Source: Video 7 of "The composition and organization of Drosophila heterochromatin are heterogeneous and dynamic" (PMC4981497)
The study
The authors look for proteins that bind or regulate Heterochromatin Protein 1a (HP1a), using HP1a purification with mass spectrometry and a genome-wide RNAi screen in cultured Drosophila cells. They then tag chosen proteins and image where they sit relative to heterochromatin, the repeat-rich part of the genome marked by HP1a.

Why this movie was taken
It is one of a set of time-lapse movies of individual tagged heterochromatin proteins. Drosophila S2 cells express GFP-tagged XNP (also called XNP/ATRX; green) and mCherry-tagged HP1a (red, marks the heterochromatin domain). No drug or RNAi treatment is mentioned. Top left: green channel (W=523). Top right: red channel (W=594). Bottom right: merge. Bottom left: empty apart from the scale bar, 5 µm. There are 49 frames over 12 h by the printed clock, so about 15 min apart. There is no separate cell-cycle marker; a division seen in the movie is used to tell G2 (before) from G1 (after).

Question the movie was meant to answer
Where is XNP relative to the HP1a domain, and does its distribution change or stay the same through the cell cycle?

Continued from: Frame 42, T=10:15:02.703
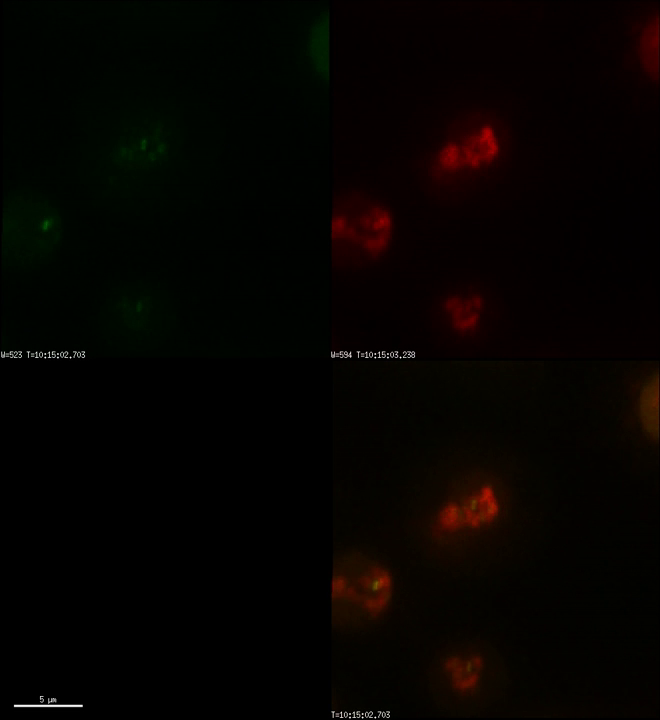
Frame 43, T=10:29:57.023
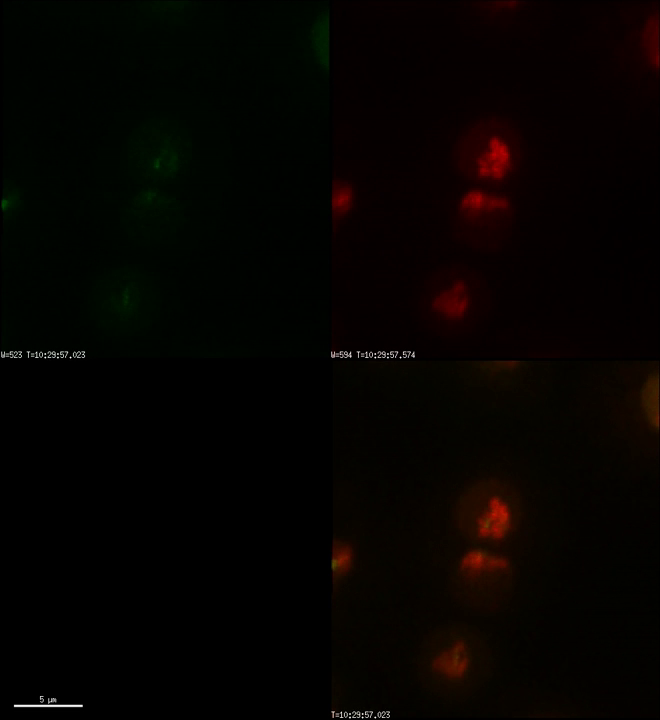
The two G1 chromosome sets are clearly in separate daughter nuclei, each with its own heterochromatin domain. Dilute HP1a fills two rounded areas, about 4 to 5 µm across, with a dark gap between them. This fits a binucleate cell with two envelopes. It doesn't weaken the case for failed cytokinesis: the earlier single round pool was about twice as wide as either nucleus and is better explained by shared cytoplasm than by two nuclei overlapping. Nothing marks the plasma membrane, so a late separation can't be excluded.

The pair has also swung round, and its HP1a domains have gone from abutting to about 3 µm apart between centres. Each domain lies toward the side of its nucleus facing the sister, one as a lobed cluster and the other as a flattened band, perhaps seen edge-on.

XNP keeps its restricted G1 pattern in both: a small bright focus plus weaker signal in the upper domain, and a fainter focus over the thicker end of the band. So each daughter has at least one enriched XNP site within a larger HP1a domain.

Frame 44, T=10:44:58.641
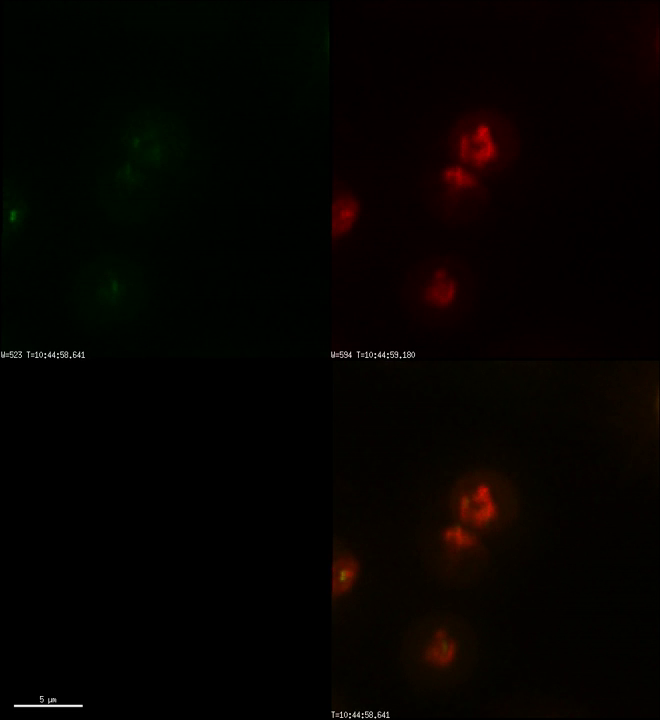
The two G1 daughter nuclei stay separate but are pressed close together, and their heterochromatin keeps rearranging as they turn. Their HP1a domains sit slightly nearer, about 2.7 µm between centres, and the lower domain still faces its sister. In the upper nucleus the lobed cluster opens again into an irregular ring around an HP1a-poor gap, as it looked at 10 h 15 min. A recurring gap fits a nucleolus forming beside the rDNA, still without a marker. The sister's band shortens from about 3.5 to 2.3 µm, more likely rotation than compaction, since the whole pair has swung.

XNP remains restricted: a small focus sits on one arm of the upper ring with a dimmer patch across it, and a weak focus lies on the sister's HP1a. The left neighbour, now more fully in view, has its bright XNP focus within the HP1a domain, so my description of it as "beside HP1a" probably reflected viewing angle.

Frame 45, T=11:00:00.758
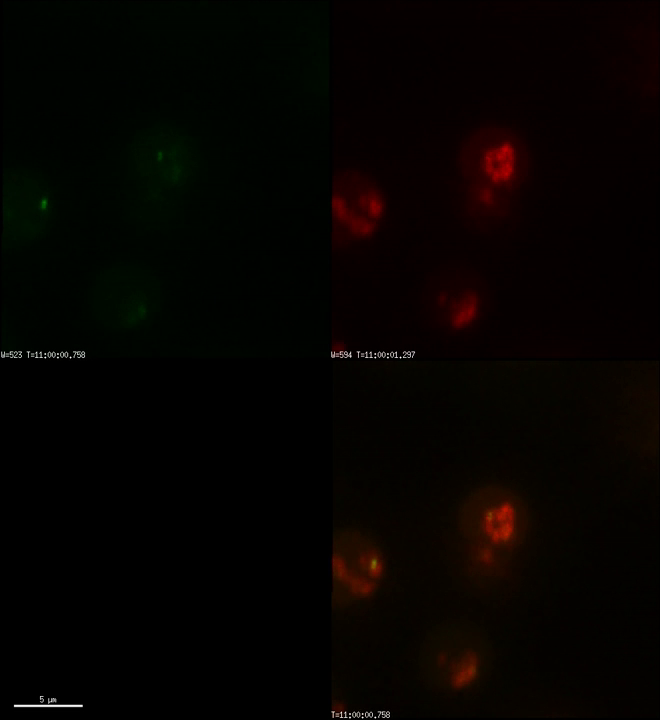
In the better-focused G1 daughter, XNP holds the same kind of site while HP1a around it resolves into a beaded ring. The HP1a-poor gap is still there and now smaller and more fully enclosed, so a persistent structure such as a forming nucleolus remains plausible. The beads may be separate repeat blocks or chromocentres packed together, though sharper focus may simply be revealing them. One compact XNP focus sits on the same side of the ring as before, with a dim patch across it, and most beads carry little XNP.

The sister's HP1a has dwindled to a weak, blurred patch about 2.6 µm away. Since its nuclear haze is faint too and the spacing has barely changed, it has probably tilted out of focus rather than lost HP1a.

The left neighbour, now more exposed, has several HP1a clumps in an arc, but only one carries the strong XNP focus. This again argues that HP1a alone does not set XNP enrichment.

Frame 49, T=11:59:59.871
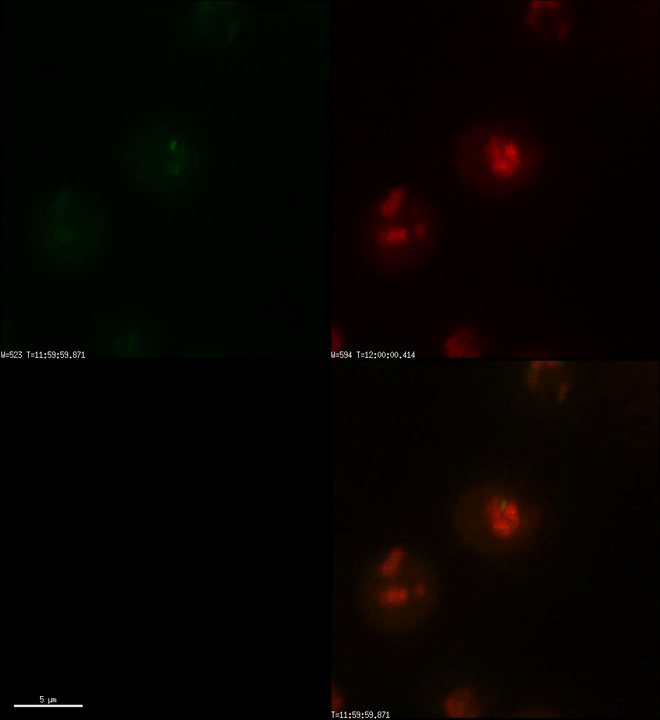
XNP keeps its selective pattern in the G1 daughter, 3.5 h after its chromosome set separated from its sister's. HP1a closes from a beaded ring into a compact, lobed cluster with only small gaps. The possible nucleolar space reopens at 11 h 30 min, then narrows, so viewing angle still matters. XNP stays in one bright focus near the domain's edge, with a broader, weaker patch 1.7 to 2 µm away. This recalls the unequal G2 pair, but the weaker signal is less compact and I can't tell whether the sites are the same.

The sister's HP1a blurs away below its partner, and a faint patch appears on the other side at 11 h 45 min. If that is the sister, the pair has rolled over each other. The single diffuse pool, now about 6 µm wide, is probably the two nuclei overlapping. Such close contact fits the binucleate cell inferred from the emptied lobe, but adds no independent proof.

In the left neighbour, the XNP focus moves clockwise with the HP1a clumps, then disappears by 12 h. Rotation out of focus is likelier than release, but no later frame can test it.

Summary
HP1a gathers repeat-rich chromatin into a changeable interphase domain, and XNP concentrates at a few sites within it or along its edge. In the central cell, two unequal XNP foci could be followed, with gaps, until just before mitosis. They were usually 0.6 to 1.1 µm apart (extremes about 0.5 and 1.5 µm), while HP1a shifted between lobes, strands and clumps. Disappearances, as at 2 h 15 min and 5 h 30 min, were brief and probably reflect depth. Fainter XNP covered other parts of the domain.

At 8 h HP1a dispersed as the cell entered mitosis, and the weak XNP over the domain went with it. XNP foci remained, but at about a third or less of the stronger focus's G2 signal; at 8 h 15 min two lay 3 µm apart. By 8 h 30 min two chromosome sets lay about 12 µm apart in a two-lobed cell, each with a pair of XNP foci and returning HP1a. One lobe then lost its chromosomes, the cell rounded up as one, and two G1 nuclei formed side by side. Compact HP1a domains had formed by 9 h 30 min. XNP stayed restricted and punctate through 12 h, though dimmer than in G2.

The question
XNP is enriched at one or a few foci within or beside the HP1a domain, with weaker signal over other parts and a diffuse nuclear pool; it does not fill the domain evenly. This pattern is broadly the same before division (3 h 30 min, 6 h 30 min) and in G1 (10 h 15 min, 12 h). In mitosis (8 h to 8 h 30 min) only the foci persist, weakened. Focus number, brightness and position within the domain vary, partly with depth and rotation.

The movie answers clearly for location and for persistence from G2 to G1, but only partly for the whole cycle. S phase is not identified, and only one division was followed.

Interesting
First, weakened XNP foci outlast most HP1a binding at 8 h to 8 h 15 min. In the paper's Lhr movie, Lhr shows no such foci in the comparable mitotic frame, so focal retention is not general to heterochromatin proteins. XNP may hold these sites by recognising DNA or histones directly. I am moderately sure of the retention, less of the mechanism; faint HP1a persists at the foci, and brightness depends on focus. Imaging at one-minute intervals in three dimensions, with HP1a depletion or XNP mutants unable to bind HP1a, would test it.

Second, each anaphase set carries a pair of XNP foci. If the G2 pair had been two sister chromatids of one site, each set should have received one, so two separate loci, perhaps homologous, are likelier. Their 3 µm separation at 8 h 15 min, mostly across the later division axis, agrees. Confidence is moderate to good. Satellite DNA FISH combined with XNP imaging could identify them.

Third, cytokinesis probably failed. One lobe was emptied of chromosomes at 8 h 45 min to 9 h, a single round cell followed, and the sister HP1a domains came within about 2.5 µm. Daughters in the Lhr and ADD1-PB movies also drift back together, but their domains stayed at least 6.5 µm apart in the frames measured. Confidence is moderate to good; the cause is unknown. A membrane marker and more divisions, including cells without tagged proteins, would settle it and show whether it is common.

